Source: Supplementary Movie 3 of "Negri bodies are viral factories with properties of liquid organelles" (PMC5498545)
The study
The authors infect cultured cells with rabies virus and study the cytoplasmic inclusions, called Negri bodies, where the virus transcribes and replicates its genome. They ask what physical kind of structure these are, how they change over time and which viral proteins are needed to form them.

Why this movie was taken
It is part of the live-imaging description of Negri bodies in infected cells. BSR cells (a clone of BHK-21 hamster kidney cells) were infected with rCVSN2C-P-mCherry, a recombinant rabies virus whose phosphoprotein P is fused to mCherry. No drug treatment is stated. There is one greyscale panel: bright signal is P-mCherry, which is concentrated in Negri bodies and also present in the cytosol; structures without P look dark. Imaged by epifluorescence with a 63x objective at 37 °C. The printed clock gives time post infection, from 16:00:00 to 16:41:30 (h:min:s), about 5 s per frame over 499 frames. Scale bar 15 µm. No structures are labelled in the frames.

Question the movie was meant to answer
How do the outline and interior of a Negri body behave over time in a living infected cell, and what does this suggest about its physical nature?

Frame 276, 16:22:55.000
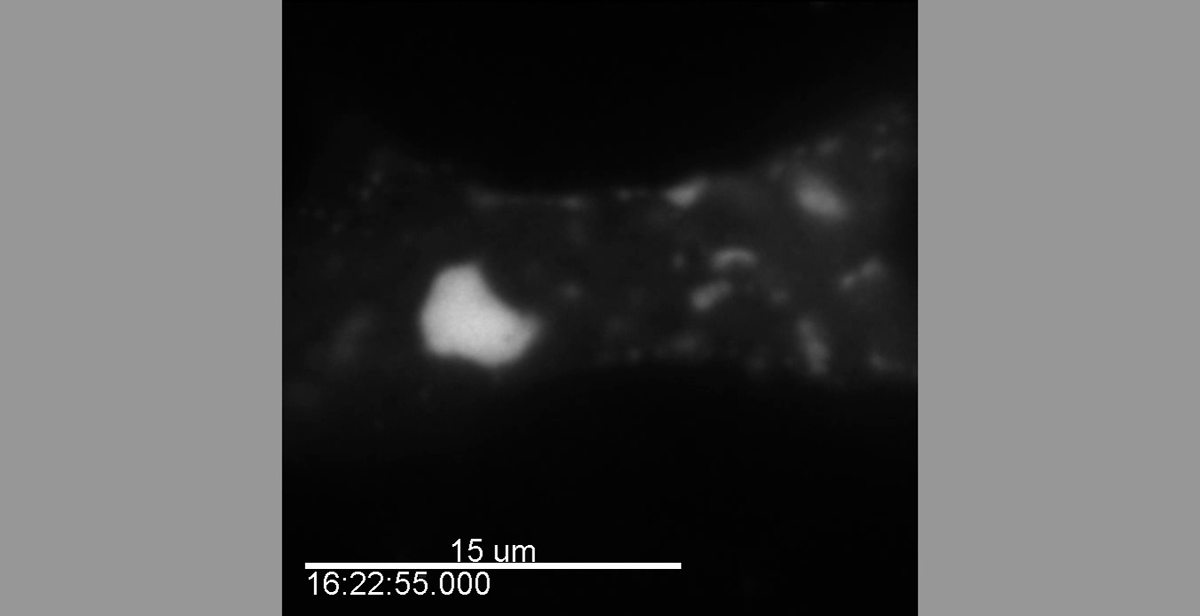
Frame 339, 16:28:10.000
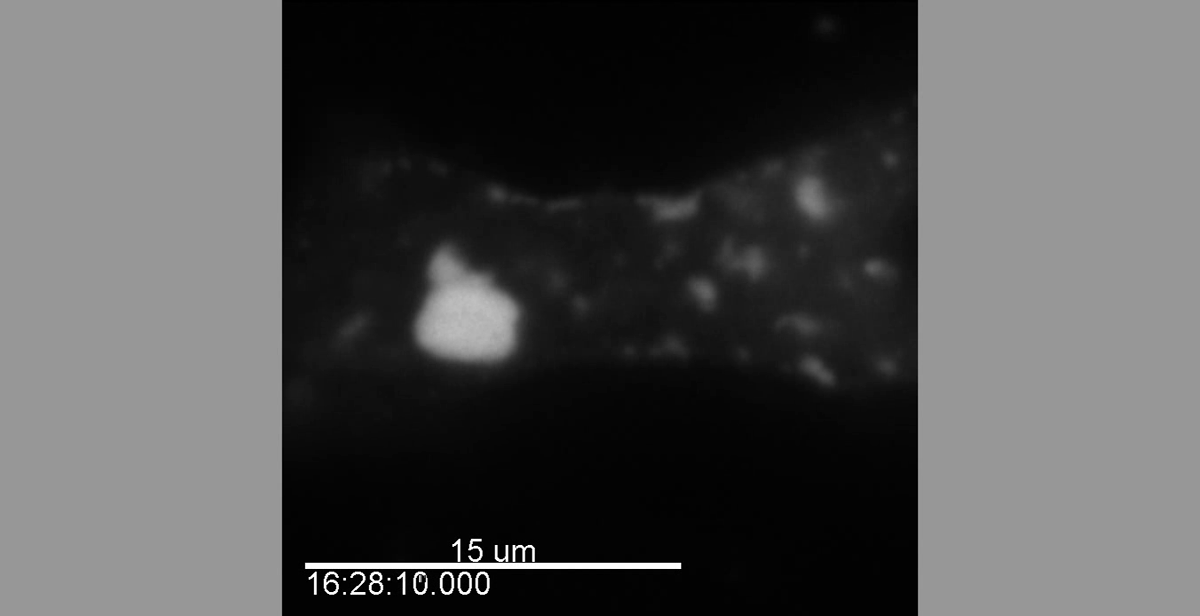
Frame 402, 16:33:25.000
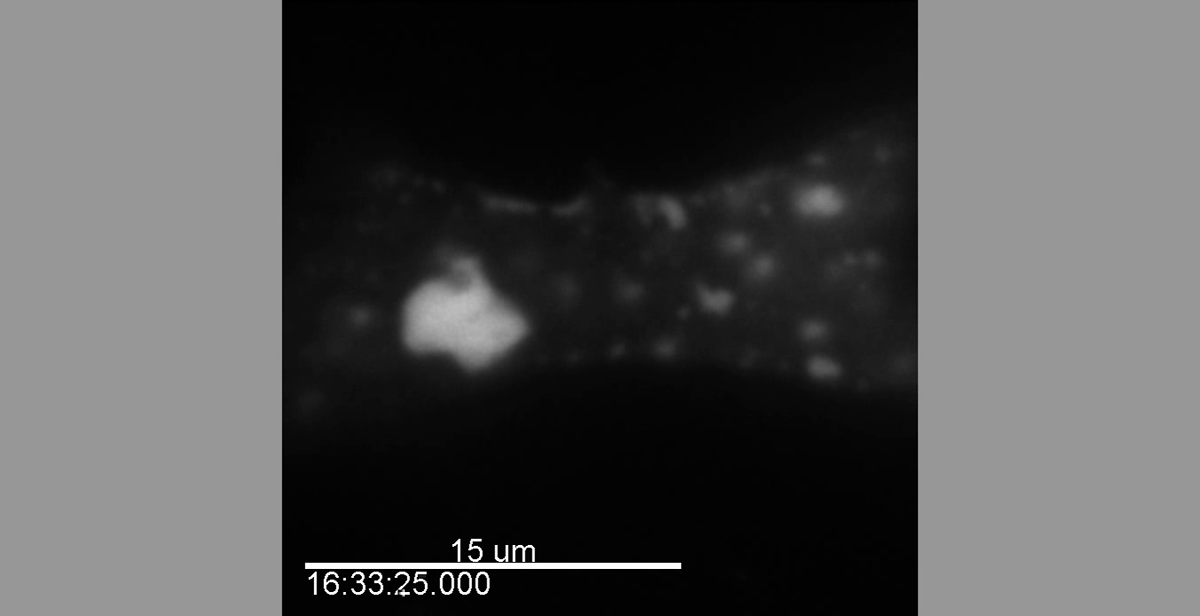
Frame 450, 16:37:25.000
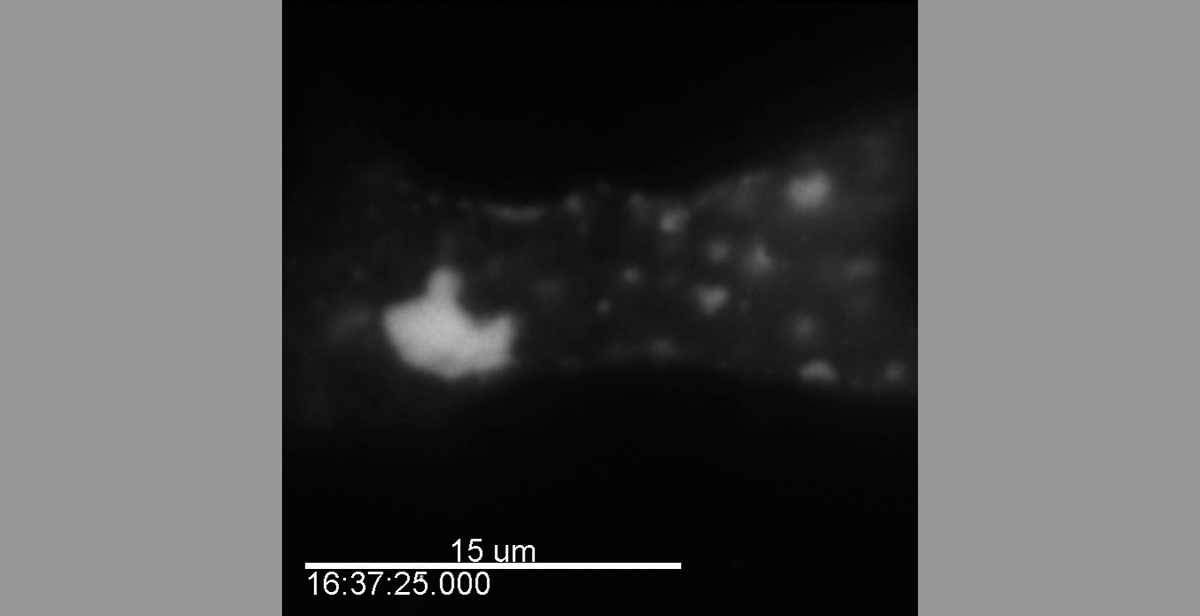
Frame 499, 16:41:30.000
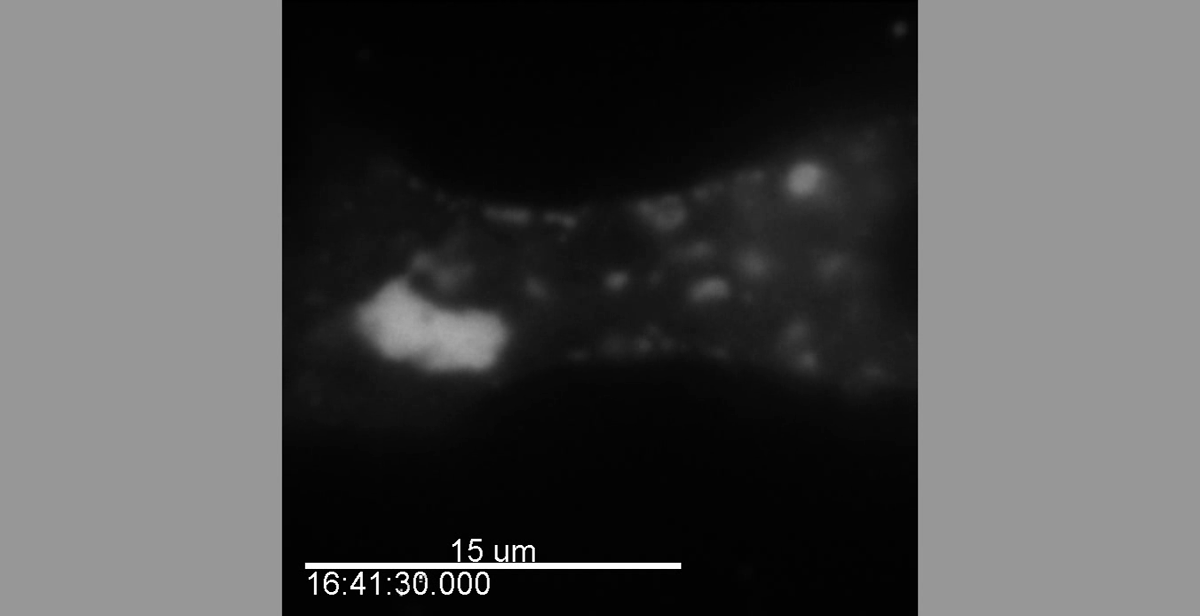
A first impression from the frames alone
A pocket is taken in from a bay, crosses the lobe and leaves on the other side. Seen: at frame 356 a P-poor pocket is at the head of a bay. By frame 370 it lies near the opposite side of the lobe with the entry closed, at frame 385 it is round and enclosed, and from frame 399 to 413 only a thin hooked rim surrounds it. The lobe is filled again by frame 427. This is entry, transit and exit of probably one object in about five minutes. Inference: P-free material can pass through the body without mixing or breaking it. This could bring in or remove host components, or be only incidental organelle traffic. The pocket's identity is unknown, and continuity between frames depends on tracking.

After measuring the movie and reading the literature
Dark pocket enters a Negri body and lingers
A dark pocket about one micrometre wide slips into a rabies virus factory in under half a minute, wanders within a micrometre of its entry for three to four minutes and probably leaves through another face; the authors already printed its entry as a bubble crossing a Negri body.

What fills the pocket is untested: there is no membrane, organelle or cytosol marker and only one plane. What follows is one event in one Negri body.

Negri bodies are liquid-like rabies virus factories, so how they handle something not made of viral protein tests their physics. The first reader saw a P-poor pocket enter from a bay, cross a lobe and leave on the other side.

The entry is real. A notch forms at frames 352-354; at 355 a dark pocket is inside, joined by a neck that closes by about 359-361. The filter responds through 355-402 and hardly at all at 200-330; duplication, saturation and focus do not explain it. Width is 0.9-1.0 µm.

'Crosses' is too strong. A single candidate is linked in 59 of 59 frames to 413, never more than 0.92 µm from entry relative to the body. Net over path is 0.07, where a synthetic straight crossing gives 0.83 and a stationary pocket 0.04-0.05. Localisation jitter explains only about 2% of the mean square step, so the pocket moves, but back and forth. I first thought its outer rim opened and resealed; synthetic closed pockets that near the edge also show no rim, 20 of 20, so that is withdrawn. From 393 it rises to the upper left, a hooked rim becomes a notch, and it is gone by about 417-420. Exit through another face is probable, not proven: other pockets appear nearby, and a weak spot remains in the lobe at 424-428.

Entry repeats in 1 of 2 movies with readable interiors; a full entry-to-exit sequence in 0 of 5. In Movie 7 a pocket enters by a notch and disappears after about 23 s, lying along a thin dark line seen before and after, without clear travel along it. The movie without virus shows none, but its body is small.

The best explanation is an organelle-sized object in a fluid that closes behind it. A trapped drop of cytosol stays possible, and gains from the non-directional path; a surface fold is less likely.

The finding is mostly in the paper. Fig. 2c prints this entry, frames 353-360, as bubbles crossing Negri bodies. The text infers vesicles from directionality, adopted after a referee rejected cytoplasm. New here is only the unprinted four minutes, in which this object is not directional; the liquid conclusion stands. Figs 5 and 6 show no pocket. I found no closer report. Any role in moving host components is untested.

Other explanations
Exclusive alternatives to the 60% organelle reading.
(1) Cytosol drop trapped by a closing bay: about 25%. For: a notch precedes it, a neck joins it to the outside, and motion is non-directional. Against: similar width over minutes, and a similar-sized pocket at frames 1-16. It was the authors' first wording, dropped after a referee objected.
(2) Fold or dent in the upper or lower surface seen in projection: about 8%. For: widefield, two thirds of intensity kept; volumes not available. Against: round and walled on all sides at 383-392; neck closure. The missing left wall no longer counts for it.
(3) P-poor stress-granule-like inclusion: about 5%. For: P-poor G3BP1 foci occur in Negri bodies in fixed cells. Against: fast entry through an open notch.
(4) Artefact of focus, bleaching or codec: under 2%.
Separate question, one pocket or two: two successive pockets about 15-25%. For: other pockets nearby at 391-396 and 424-428, and the hooked pocket reappearing at 413. Against: no competing candidate in 59 of 59 frames, steps into 364 and 383 only 0.23 and 0.14 µm.

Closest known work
Nearest: PMC5498545 (source, opened), same event, entry printed, same liquid conclusion. Left as new: only the later four minutes, one event, and that it is not directional.
PMC5066959 (opened, keyword passages): P-poor G3BP1 areas enclosed in Negri bodies of fixed cells; no dynamics.
PMC9767369 (opened, keyword passages): condensate-membrane contact, and lipid vesicles in a synapsin liquid phase; no crossing pocket in those passages.
PMC7835873 (opened, keyword search): no match.
PMC10203268 and PMC10695400 (abstracts only): membrane wetting by reconstituted condensates; membranes inside influenza inclusions. Analogues, not the same event.

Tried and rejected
Rim lost then regained at 364-383: withdrawn, since injected closed pockets at the same edge distance show no wall in 20 of 20 frames. Path inflated by jitter: rejected, since jitter is about 2% of the mean square step. Steady transport along the Movie 7 line: not shown (net 0.39 of 2.59 µm), and several line-angle readings outside the pocket frames scatter where the dark area is tiny. N-P inclusions as negative control: too small to decide. Movies 1, 6, 9: saturated. First tracking script gave no output. No diffusion exponent is claimed, because the lobe itself deforms.

